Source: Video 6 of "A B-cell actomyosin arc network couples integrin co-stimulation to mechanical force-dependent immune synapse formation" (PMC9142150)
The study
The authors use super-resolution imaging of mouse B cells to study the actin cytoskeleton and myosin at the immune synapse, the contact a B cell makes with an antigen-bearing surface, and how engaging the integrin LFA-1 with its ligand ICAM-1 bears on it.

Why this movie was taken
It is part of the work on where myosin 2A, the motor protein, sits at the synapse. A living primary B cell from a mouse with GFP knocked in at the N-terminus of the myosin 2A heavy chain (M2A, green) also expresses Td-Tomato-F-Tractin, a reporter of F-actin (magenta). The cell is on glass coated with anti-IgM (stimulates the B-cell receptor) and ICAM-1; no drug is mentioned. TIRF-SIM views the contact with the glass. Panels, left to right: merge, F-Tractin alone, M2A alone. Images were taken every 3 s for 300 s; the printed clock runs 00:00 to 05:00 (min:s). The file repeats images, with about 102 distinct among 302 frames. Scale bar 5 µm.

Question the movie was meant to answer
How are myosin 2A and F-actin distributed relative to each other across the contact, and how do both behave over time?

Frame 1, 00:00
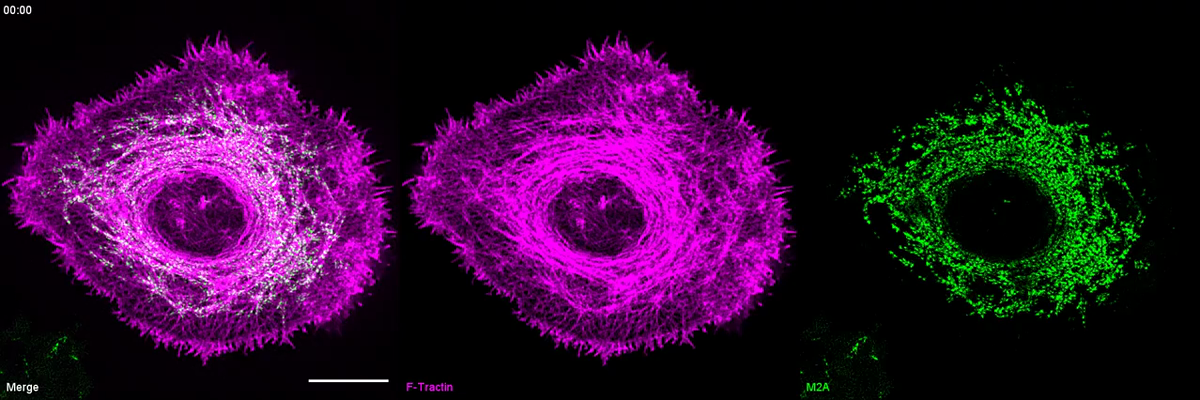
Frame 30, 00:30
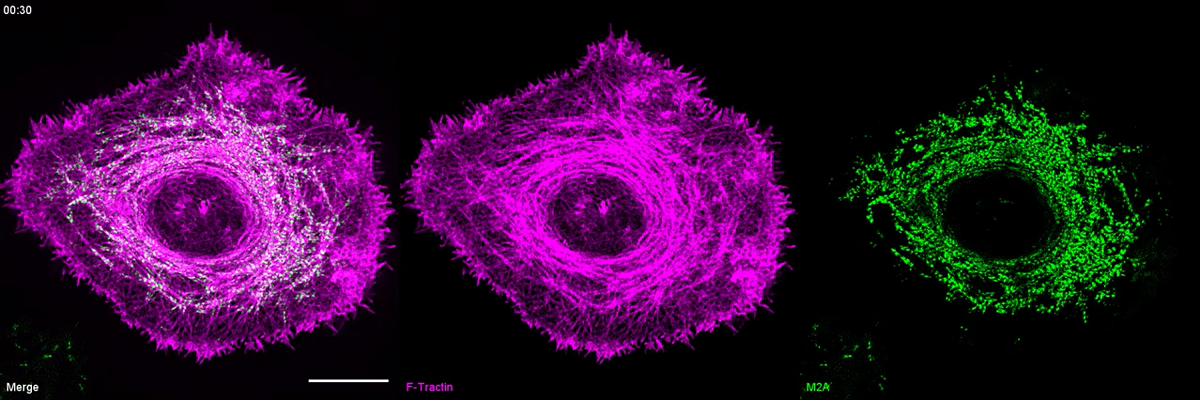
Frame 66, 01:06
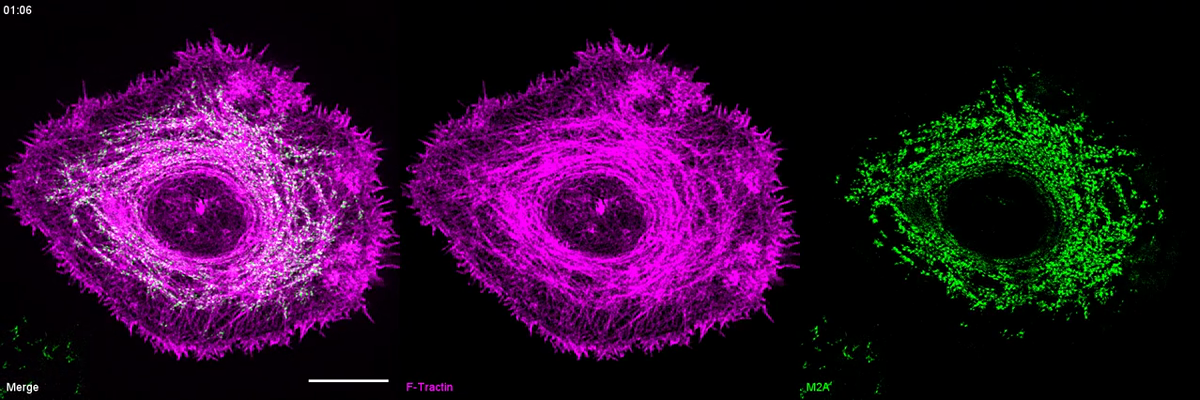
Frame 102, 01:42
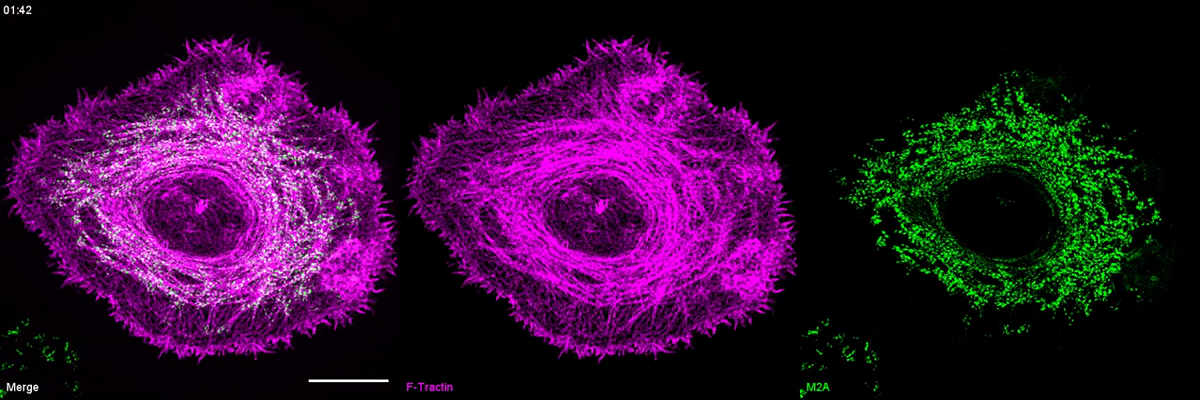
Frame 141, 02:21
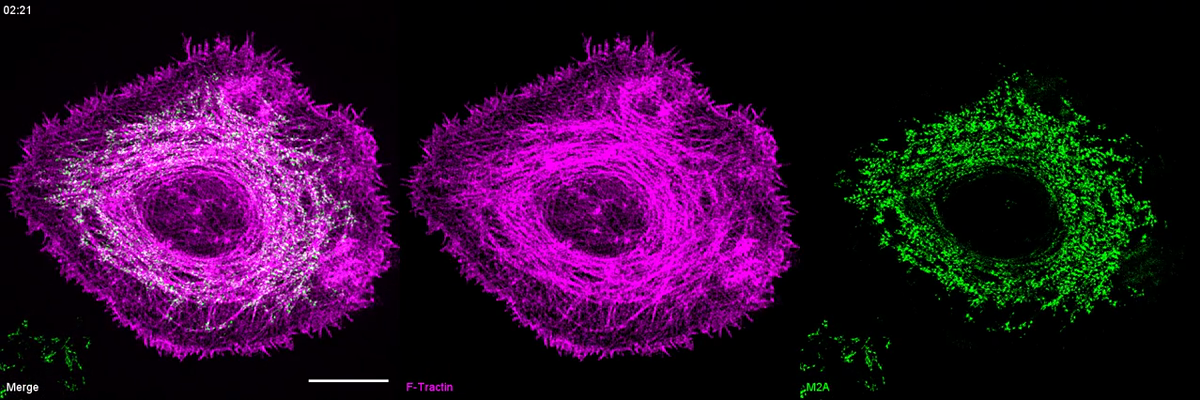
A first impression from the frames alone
The round arc ring is remodelled into a teardrop, with straight parallel bundles meeting in a V at the pointed end. Seen: at 00:00 the centre is mildly oval and the arcs toward the pointed end are curved and loosely arranged. From about 02:30 the arcs on the flank leading to the point are long, nearly straight and parallel. By 04:00 to 05:00 they meet arcs from the opposite flank in a sharp apex, and the centre has drawn out toward it, while the outer cell outline changes little. Established: contractile arcs under even tension tend to be circular, and a corner needs a localised anchor or uneven tension. Inference: the apex may be held by adhesions, probably LFA-1 on ICAM-1, so that arcs change locally from sweeping structures to anchored, stress-fibre-like bundles. It may also be an early break of symmetry before the synapse becomes motile. The notes describe the lengthening and the stalled border, but not the straightening of the arcs or the V junction.

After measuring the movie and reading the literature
Actin ring slows and becomes pointed on one side
In one B cell spread on glass, the innermost part of the ring of actin and myosin bundles nearly stopped moving inward on one side and straightened into a corner over five minutes, while the cell outline hardly changed; four other cells did not clearly do this.

First, the limits: this was seen in one of five ICAM-1 cells measured. Only two of the other four (Videos 2B and 3) are comparably long actin movies, and neither formed a progressive corner. The proposed cause, anchorage by LFA-1, cannot be tested: no integrin, talin or traction marker was imaged.

A B cell on antigen and ICAM-1 builds a ring of actin arcs loaded with myosin 2A around an actin-poor centre. In this cell the inner ring does change shape. On the upper-left flank arc curvature falls steadily from 0.18 to 0.03 per µm in actin and from 0.31 to about zero in myosin. Near the inner rim the flanks close from 91 to 69° (actin) and 97 to 56° (myosin), and the border at the apex recedes by about 0.8-1.2 µm. The outline keeps its aspect ratio.

But the first reader's account needs narrowing. Further out, the V is present from the first frame, at 50 to 56° in actin. Straightening is clear on one flank and only near the inner rim; it is weak or noisy at larger radius. Myosin curvature also falls in two other sectors, curvature does not rise at the apex itself, and elongation of the hole vanishes at one threshold. There is no step at 02:30.

Flow gives a lead. At the apex, inflow of 0.4-1.5 nm/s falls to about zero in the second half; the right and lower sides of the ring keep about 2-3 nm/s. Yet slowing also reaches the upper side. In the apex pocket myosin falls 71% and actin by a third, but myosin also roughly halves at the upper inner rim. My inference is that inner arcs are lost faster than replaced where inflow fails, so the border retreats to the outer corner. Turnover was not measured. Opposed flows and agreement of both channels argue against drift. Partial lifting from the TIRF field could add to the fading. Motility is not supported, and a random transient distortion cannot be excluded.

Fig. 3, opened, shows this cell only as an early still and for filament assembly; the text treats the ring as concentric and radially symmetric. The nearest paper opened shows flowing arcs becoming straight, adhesion-bound stress fibres in U2OS cells. What is left as new is a single B-cell example under a stable outline, so I score it low.

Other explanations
(a) Adhesion-anchored conversion of sweeping arcs to stress-fibre-like bundles (about 20%; may cause the stall). For: local slowing with straightening. Untested: no LFA-1, talin, vinculin or traction in this movie. Against: the inner apex pocket is dim in M2A from frame 2.
(b) The wedge partly leaves the TIRF field (about 15%). For: dim, mottled M2A; fading. Against: F-Tractin stays bright in the outer wedge and orientation changes in both channels. No depth data.
(c) Early symmetry breaking before motility (about 5%). Against: outline aspect ratio unchanged, centroid shift about 0.2 µm in 300 s. Needs a longer movie.
(d) Random, transient ring distortion (about 7%). For: 0 of 4 other cells. Cannot be excluded from one cell.
(e) Drift, SIM or bleaching artefact (about 3%). Against: simultaneous inward flow from opposite sides and agreement of both channels.

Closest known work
Nearest: PMC4714978 (opened by keyword): in U2OS cells curved transverse arcs fuse during centripetal flow into straight ventral stress fibres held by focal adhesions. Same: flowing curved arcs become straight bundles. Differs: adhesions and fusion shown there; lymphocyte ring with no adhesion marker here.
PMC7049817 (opened by keyword): T-cell synapses on anti-CD3/ICAM-1 elongate and become motile as foci and tension fall. Differs: whole-contact elongation over about 20 min; here outline stable.
PMC5560663 (opened by keyword): T-cell arcs scored organised, disorganised or absent; no pointed class found.
PMC2707003 (abstract only): LFA-1 ligation on NK cells gives asymmetric spreading. PMC12936205 (abstract only): outward microcluster movement.
Left as new: one B cell whose inner arc ring slows and becomes cornered at one pole under a stable outline.

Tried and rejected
F-Tractin lumen segmentation by global threshold (fragments). Net outward arc flow: kymographs suggest slight drift, PIV about zero and single-line velocities have large errors. M2A curvature at r 70-95 px (noisy). Motility reading. A stall confined strictly to the apex: slowing also reaches 90-135°. Repeat in other cells: 0 of 4.

